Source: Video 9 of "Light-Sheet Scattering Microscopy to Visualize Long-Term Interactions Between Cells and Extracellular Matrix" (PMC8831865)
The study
The authors test light-sheet scattering microscopy (LSSM), which forms images from elastically scattered laser light without fluorescent labels, as a way to film collagen matrices and the cells embedded in them.

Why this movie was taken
To test whether LSSM can be used to study mechanical interaction between cells and matrix. Non-labelled SK-MEL-5 cells (a human melanoma line) were embedded in rat tail collagen (2 mg/ml). There is no fluorescent marker: cells and collagen both appear by scattering, and the authors tell them apart by morphology. Single panel, in pseudocolour; the colour bar runs from white through blue to red and has no labels (probably scattering intensity, low to high). Each frame is a maximum intensity projection of 295 slices, 1 µm apart, so different depths overlap. Imaged at 37 °C every 1 min for 2 hours. Scale bar 20 µm. A clock is printed top left; the last file frame again reads 00:00:00, so the movie may return to its start.

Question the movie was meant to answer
Do the cells and the surrounding collagen fibres change in position, shape or arrangement over time, and if so where and when?

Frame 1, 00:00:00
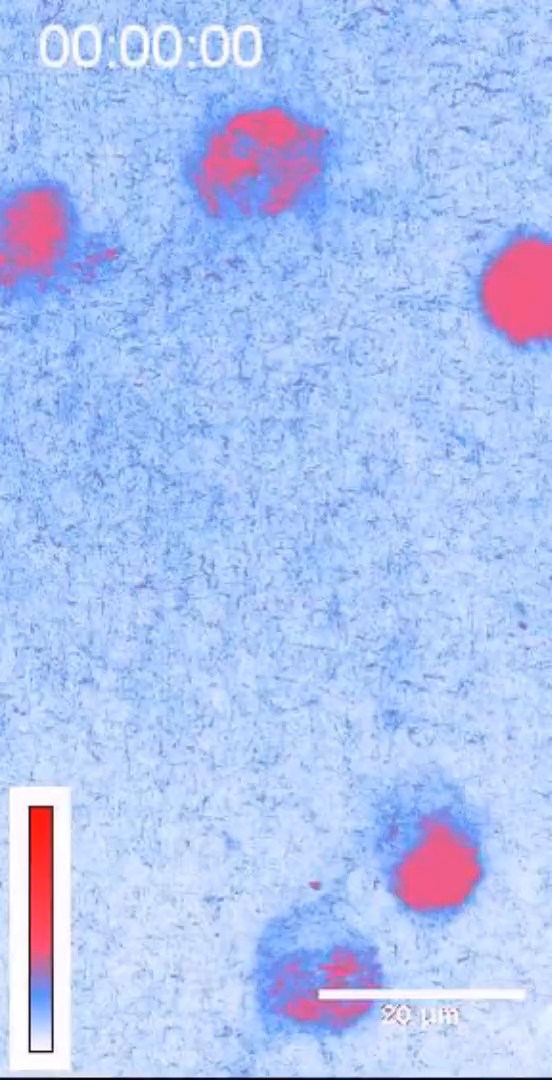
Melanoma cells sit inside a fibrous collagen I gel, and the two can act on each other mechanically. In other 3D collagen work, such cells grip fibrils through integrins, push out actin-driven protrusions and pull with actomyosin, so nearby fibrils shift, align or bunch; the matrix in turn resists and guides the cells. The experiment asks whether label-free scattering can catch this exchange over two hours.

At the start, five cells lie scattered through the gel, two cut off by the field edge. They are mostly compact and rounded, roughly 10 to 13 µm across, with no long spindle shape, so they probably have not yet spread fully or polarised. Two scatter strongly and almost uniformly, while the upper central cell and the lowest cell are patchy, perhaps because organelles, granules and nucleus differ in refractive index. Weakly scattering fringes around several cells could be thin cytoplasm, adjacent collagen or out-of-focus light.

The cell at the left edge is the exception: strongly scattering strands extend from its lower flank into the gel, either a protrusion or collagen gathered against it. Elsewhere the collagen forms a fine mesh of short fibrils without obvious alignment toward cells. Because depths are projected together, apparent neighbours need not touch, and one frame cannot show traction.

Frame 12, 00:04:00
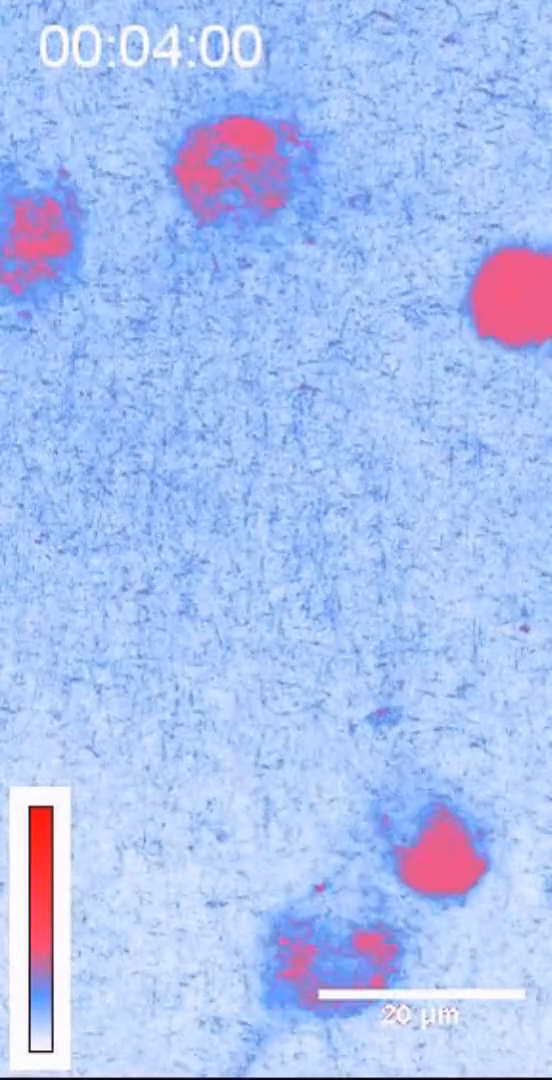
The melanoma cells are actively remodelling their surfaces and interiors within minutes, while the collagen holds its general arrangement. The left-edge cell withdraws the strands on its lower flank between minutes 1 and 2; that speed favours a retracting protrusion over the gathered collagen I had allowed for, although released fibrils cannot be excluded. Its body then becomes patchy, probably as organelles redistribute or the cell rotates.

The lowest cell gains a faint strand from its lower flank, visible from about minute 1 and persisting, either a thin protrusion or a fibril bundle under tension. Its strongly scattering material separates into two clusters around a weaker centre. The upper central cell's dense body shifts about 2 µm, leaving a weakly scattering, granular fringe behind.

The cells shift in different directions while small specks in the gel barely move, so stage drift alone cannot explain this. Actomyosin contractility is the likely driver, but no lasting fibril alignment yet shows traction.

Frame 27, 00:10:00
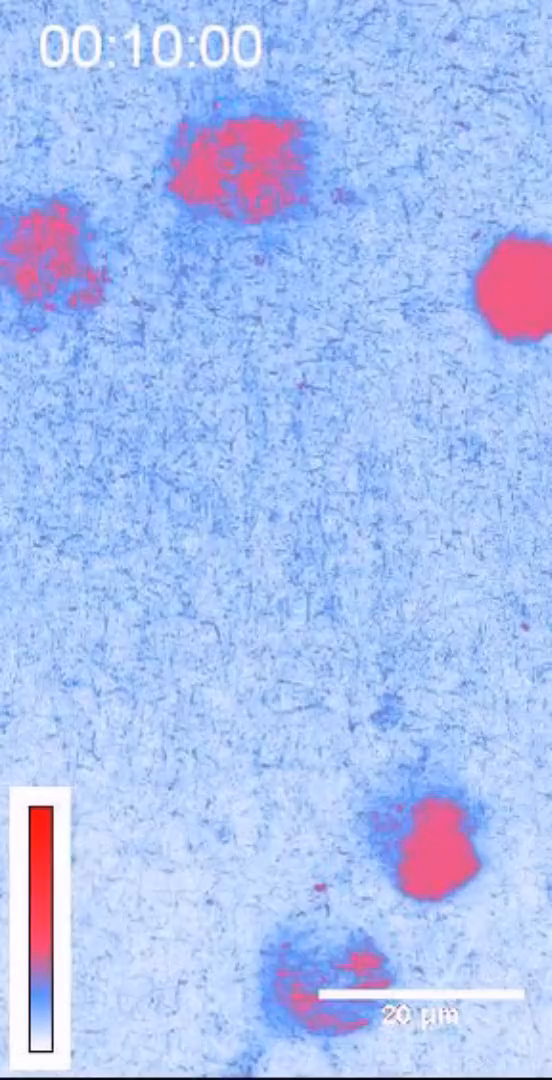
The left-edge melanoma cell is probing the gel with short-lived protrusions and changing direction within minutes. At minute 6 it sends a thin, branched process roughly 6 µm toward the upper central cell, absent a minute earlier. A corner of that neighbour points back at minute 7, but by minute 8 only a weak trace remains, and the left-edge cell's strongly scattering material extends instead toward its lower flank away from the edge. Fast actin-driven extension and retraction would fit; brief contact or a fibril pulled between the two is possible, though depth overlap prevents proof.

The upper central cell broadens by about 2 µm, reoccupying its fringe. The right-edge cell acquires flatter facets, probably through cortical tension or local adhesion. The lowest cell's two clusters join into a lower crescent, and its strand thickens around minutes 6–8 before weakening, which favours a dynamic protrusion over a stable bundle. Collagen shows no lasting alignment.

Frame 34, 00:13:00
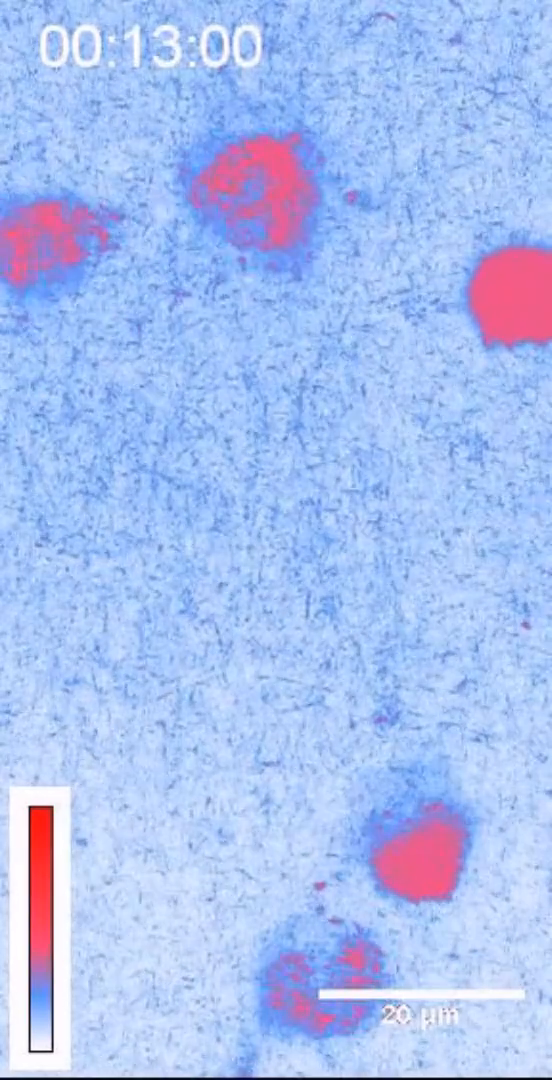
The left-edge melanoma cell turns its protrusive side from the gel below it toward the upper central cell, so its polarity is still unsettled. At minute 11 its strongly scattering material forms two downward prongs; by minute 12 these have drawn in and a hooked process leads on the inward flank, and by minute 13 the body lies lengthwise behind a tapered, frayed tip. Retraction on one side and actin-driven extension on another would fit. A gap of several micrometres remains, so contact is not shown.

The upper central cell rounds up and shifts about 3 µm, its dense material arranged around a weakly scattering centre, possibly the nucleus or a vacuole. The cell above the lowest one gathers its dense body away from a weak fringe, while the right-edge cell gains small points on its lower flank, perhaps anchorages.

A speck beside the upper central cell moves just under 1 µm while a distant one stays put: possibly local matrix displacement, but a loose particle would look the same. The collagen shows no lasting alignment.

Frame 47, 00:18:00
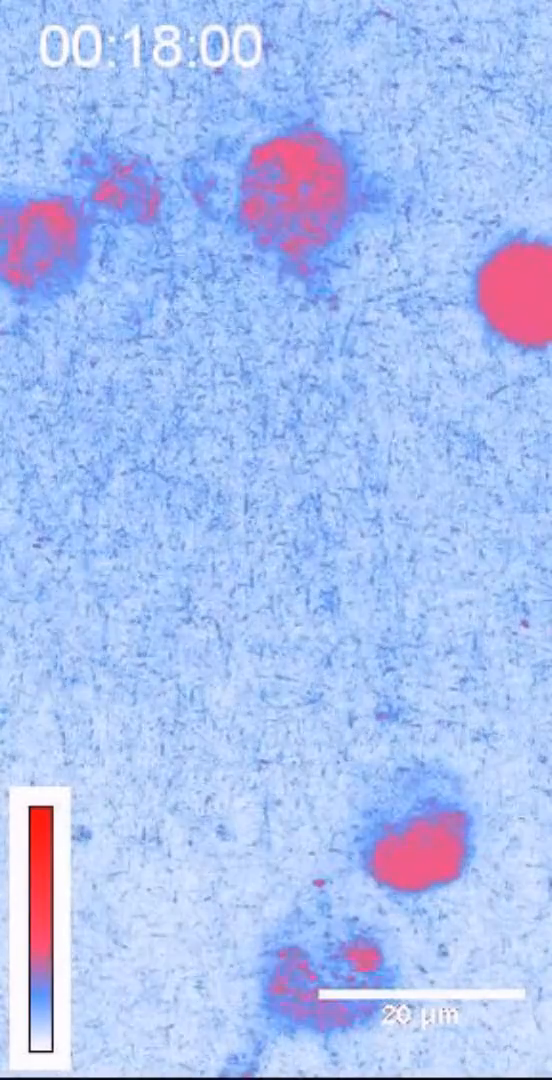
The left-edge melanoma cell commits to the protrusion it began last time. Between minutes 14 and 16 its frayed tip reaches toward the upper central cell and branches, then broadens into a patchy lobe about 7 µm wide, while the cell body rounds up behind a weakly scattering neck. Unlike its earlier probes, the lobe persists to minute 18, as if stabilised by adhesion; a large bleb, or a fragment separating from the cell, would look similar in projection.

The upper central cell moves away from it: its dense body shifts about 3 µm, leaving a weak patch on the side facing the lobe, probably a trailing tail or cytoplasm. By minute 18 it also has a new strand on its lower flank. Whether the neighbour influences this retreat is unknown.

The right-edge cell loses its lower points by minute 16 and becomes smooth, so any anchorage there was temporary. The lowest cell keeps its strand. The collagen still shows no lasting alignment, even between the two active cells.

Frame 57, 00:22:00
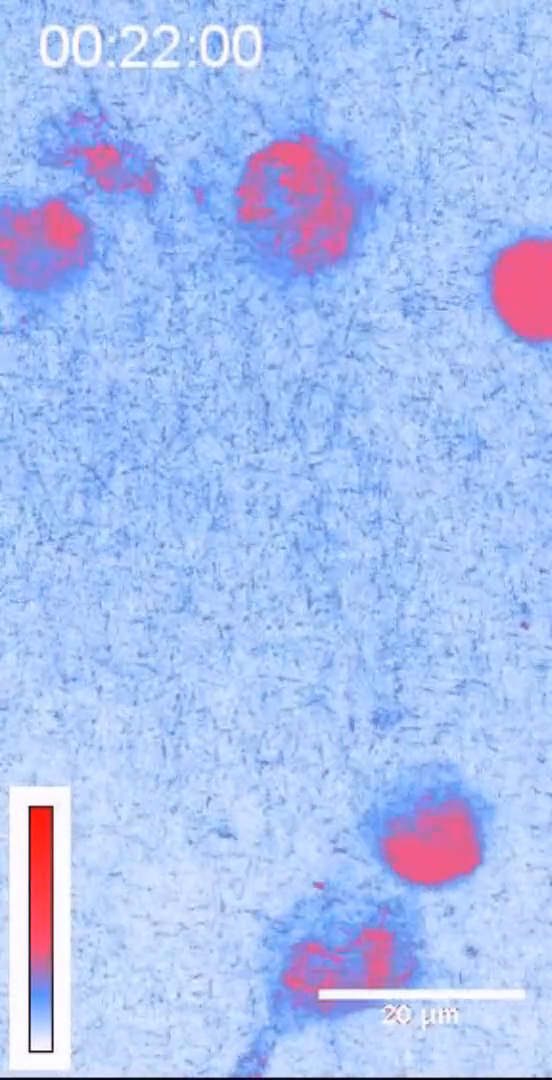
The left-edge melanoma cell's lobe survives but redirects, so my reading that the cell had committed toward its neighbour was too strong. From minute 20 the lobe lengthens to roughly 11 µm, its inner end holding nearly still while the opposite end spreads outward. A weakly scattering gap now separates it from the rounded body. It could be a protrusion on a thin neck, a detached fragment or a small separate cell at another depth.

The upper central cell withdraws its lower strand by minute 20 and rounds up, its dense material ringing a weaker centre, as it did earlier; the weak patch facing the lobe shrinks to a speck.

The lowest cell shifts about 2 µm away from its strand, which becomes clearer, with strongly scattering points. A trailing tail still attached to collagen would fit, though a growing protrusion would too. The two other cells move about 1 µm while gel specks stay put, arguing against drift. Collagen shows no lasting alignment.

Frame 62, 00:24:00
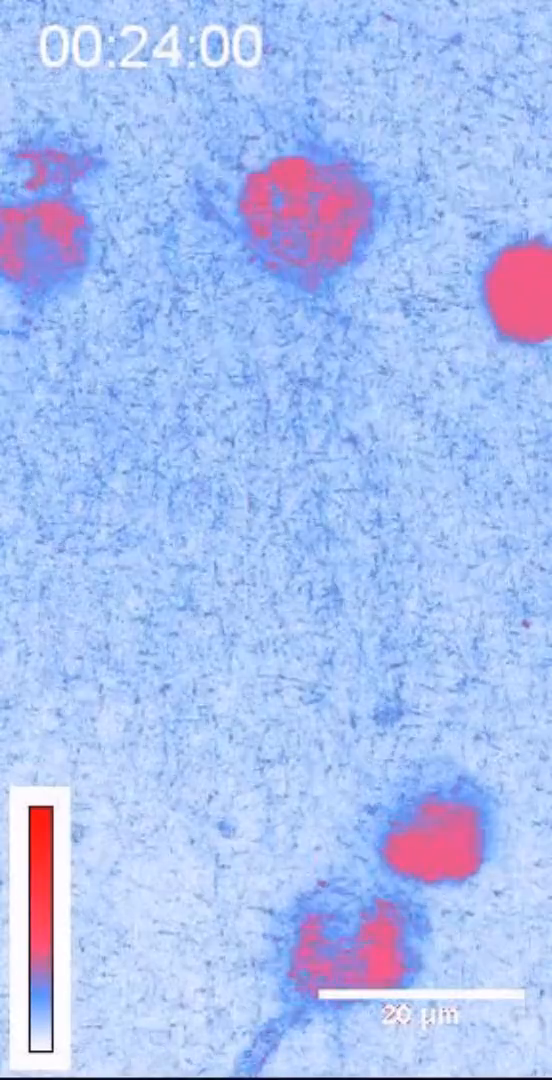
The left-edge melanoma cell pulls its lobe back. Between minutes 22 and 23 the lobe's inner end retreats about 5 µm from the upper central cell, and by minute 24 the shortened lobe has drawn down against the body, nearly closing the gap. Return to the body favours a connected protrusion reeled in by actomyosin over a detached fragment, though a separate cell at another depth is not excluded.

The upper central cell shifts roughly 2 µm farther away and downward. A thin, straight strand about 6 µm long now runs from its trailing side through the place where the isolated speck lay. That speck may therefore have been part of a retraction fibre still anchored to collagen; a single taut fibril would look similar.

The lowest cell moves about 1 µm upward while its strand stays in place and lengthens toward it, strengthening the trailing-tail reading. Its dense material surrounds a weaker centre again. Specks in the gel barely move, and the collagen shows no lasting bulk alignment.

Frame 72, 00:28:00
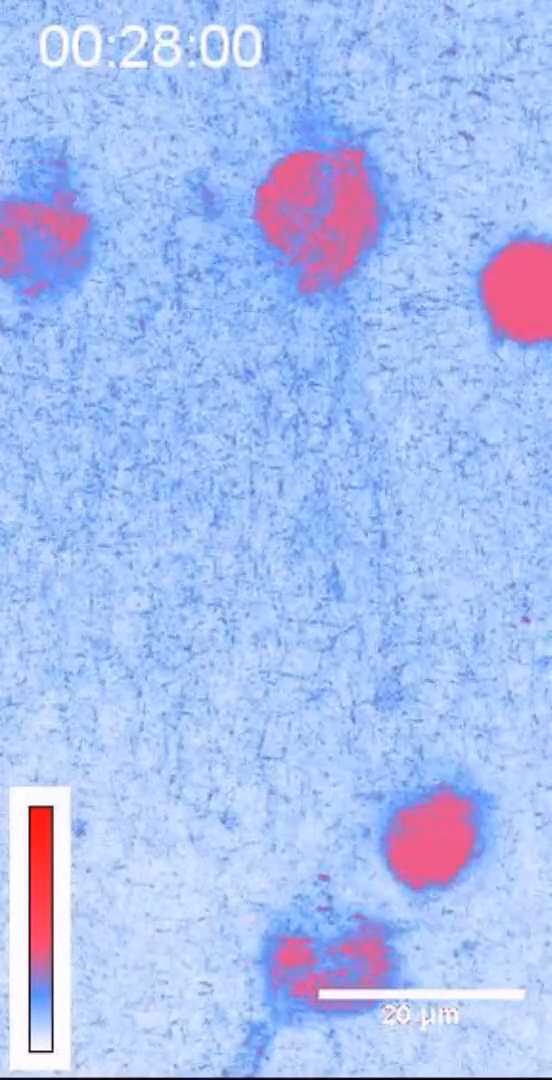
The collagen beneath the upper central melanoma cell is drawn toward it. Between minutes 24 and 28 fibrils as far as about 40 µm below the cell move up to about 1 µm its way, while gel beneath the left-edge cell moves about 0.2 µm and gel above the right-edge cell moves 0.3–0.7 µm in the opposite direction, so drift cannot explain it. Fibrils below also begin to line up weakly along the pull. Traction through the cell's lower side is the simplest cause; fibroblasts in collagen likewise draw fibres toward themselves as they extend and retract processes (PMC2764386). Force is not measured, and a puller at another depth is possible.

The lowest cell moves 1.5–2 µm back toward its strand, against the gel speck above it, which rises about 0.7 µm. This weakens my trailing-tail reading: an anchored protrusion could be pulling the cell in, although elastic recoil of a stretched tail would also fit.

The upper central cell's trailing strand fades from minute 26, leaving a small patch apart from the cell, as a detached retraction fibre might. The left-edge cell's lobe dwindles to a weak fringe, further supporting a retracted protrusion, and the cell above the lowest one rounds up into its former fringe.

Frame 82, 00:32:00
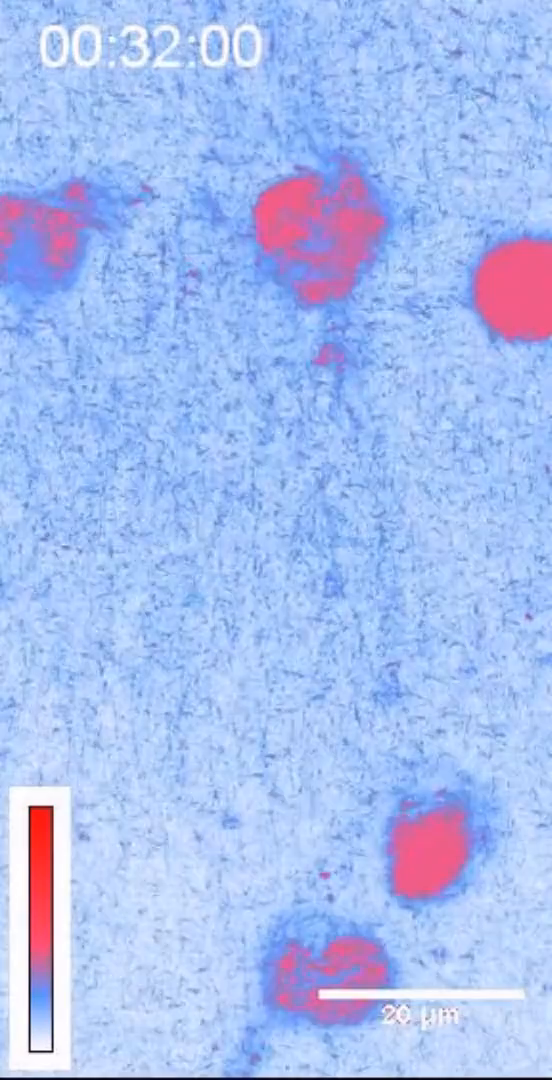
The melanoma cells renew their probing on different flanks. From minute 29 the upper central cell puts out a faint strand from its lower flank. It stretches 6–7 µm and gains a strongly scattering patch by minute 30, while the body follows by about 1 µm. This looks more like a leading protrusion than a trailing fibre, with the patch perhaps being cytoplasm or bunched collagen.

At minute 30 the previously quiet right-edge cell bulges 4–5 µm toward this neighbour, then is round again by minute 31. Blebs are known to expand and retract this fast, but with only one time point, a passing object or motion during the depth scan is also possible.

The left-edge cell gathers dense material on its upper side and by minute 31 extends a new branched process inward. The lowest cell continues about 1 µm toward its strand, consistent with being pulled in. The collagen beneath the upper central cell does not spring back: it creeps another 0.2–0.3 µm toward the cell while gel beneath the left-edge cell stays put, and its weak alignment along that direction persists, as continued traction would give.

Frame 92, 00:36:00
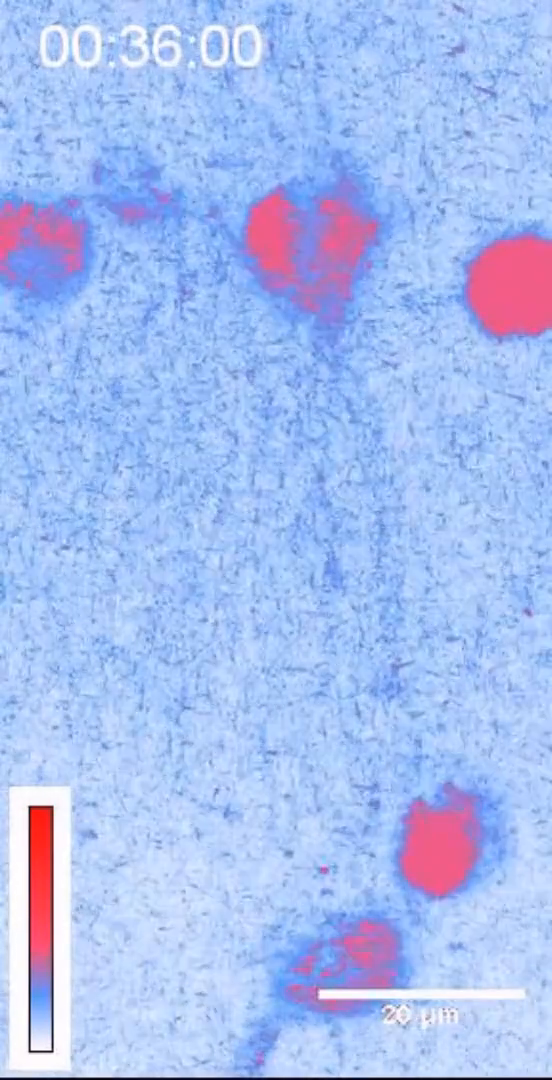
The left-edge melanoma cell repeats its earlier cycle, turning a thin process into a lobe. By minute 34 the process branches and broadens, and by minute 36 a patchy lobe 7–8 µm wide sits on a narrow, weakly scattering neck beside the rounded body. This recurrence supports a protrusion over a detached fragment. Weak traces now enter the gap toward the upper central cell, but contact is not shown.

The upper central cell loses the separate patch on its strand by minute 34 while its body tapers 2–3 µm into that side. Cytoplasm flowing into a leading protrusion would fit, though the strand may simply have been reeled in. Meanwhile the collagen below comes up by another 0.4–0.6 µm, against about 0.1 µm beneath the left-edge cell. Cell and fibrils thus approach each other, as they would if the lower process were gripping and pulling.

The lowest cell moves about 1.5 µm away from its strand again and stretches along the strand's axis, so my pulled-in reading does not hold; a tether under alternating tension and slack is likelier. The gel speck above it rises about 0.5 µm with the surrounding collagen. Its upper neighbour sends two short prongs into its fringe.

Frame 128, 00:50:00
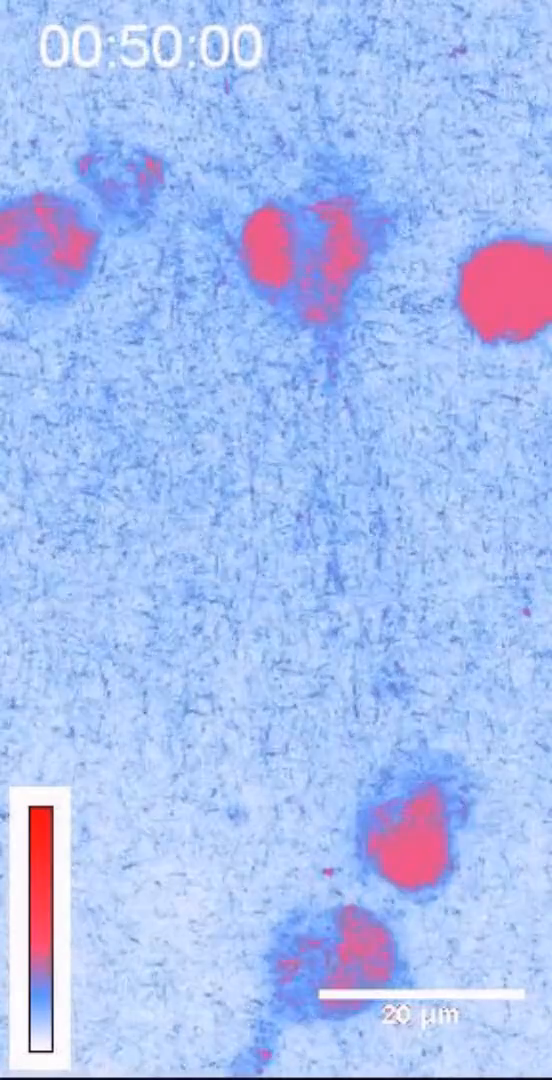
The left-edge melanoma cell's lobe does not retract this time. By minute 40 it rounds into an 8 µm body with a strongly scattering rim and weaker centre, and it keeps that form to minute 50, while the traces toward its neighbour vanish. This weakens my preference for a simple protrusion: a stable bleb, fragment or small neighbouring cell is again plausible.

The cell above the lowest one repolarises. Its weak fringe shifts from one flank over the top to the other, and mostly after minute 45 the whole cell moves about 3 µm in the fringe's new direction. Thin cytoplasm leading the dense body would fit; gel specks shift only about 0.4 µm, the other way.

The lowest cell rounds up by minute 40, then gathers dense material away from its persistent strand. The upper central cell's strand withdraws, reappears by minute 43, and is clear again at minutes 47–50. The collagen below stays where it was drawn, within about 0.2 µm, and keeps its weak alignment, so the earlier pull is held rather than extended or released. Faint streaks lie in line below the cell, though some were present already.

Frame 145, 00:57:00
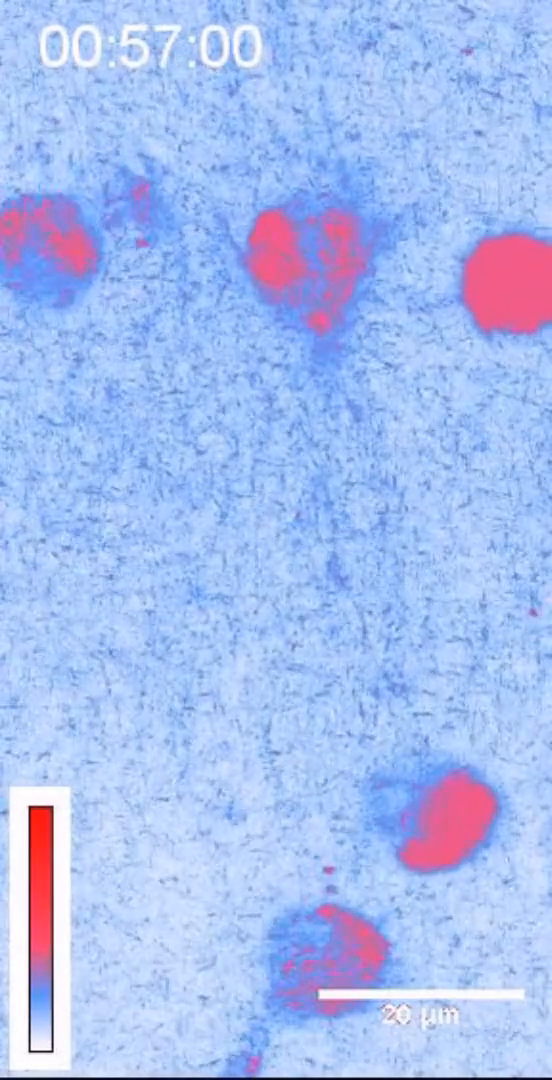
The melanoma cell above the lowest one reorganises its interior more than it travels. From minute 52 its weak fringe spreads to the side opposite its earlier heading, and by minute 57 the dense body, now elongated, has moved about 5 µm into the old fringe region while the whole outline moves only about 2 µm. The fringe now trails, so my reading of it as leading cytoplasm holds for only part of the time; cell rotation or actomyosin-driven displacement of nucleus and organelles fits better.

The left-edge cell's lobe narrows from minute 54 and by minute 57 is a thin remnant, weakening the idea of a stable neighbouring cell, though a flattened fragment turning edge-on is possible.

The upper central cell's lower strand shortens to a tapered stub. The lowest cell keeps its tail and now points toward a nearly fixed gel speck, with another speck between, perhaps along a thin process. Distant specks shift 0.5–1 µm, but much of the gel shifts the same way, so drift could explain this. The fibrils below the upper central cell stay weakly aligned and gain no further pull.

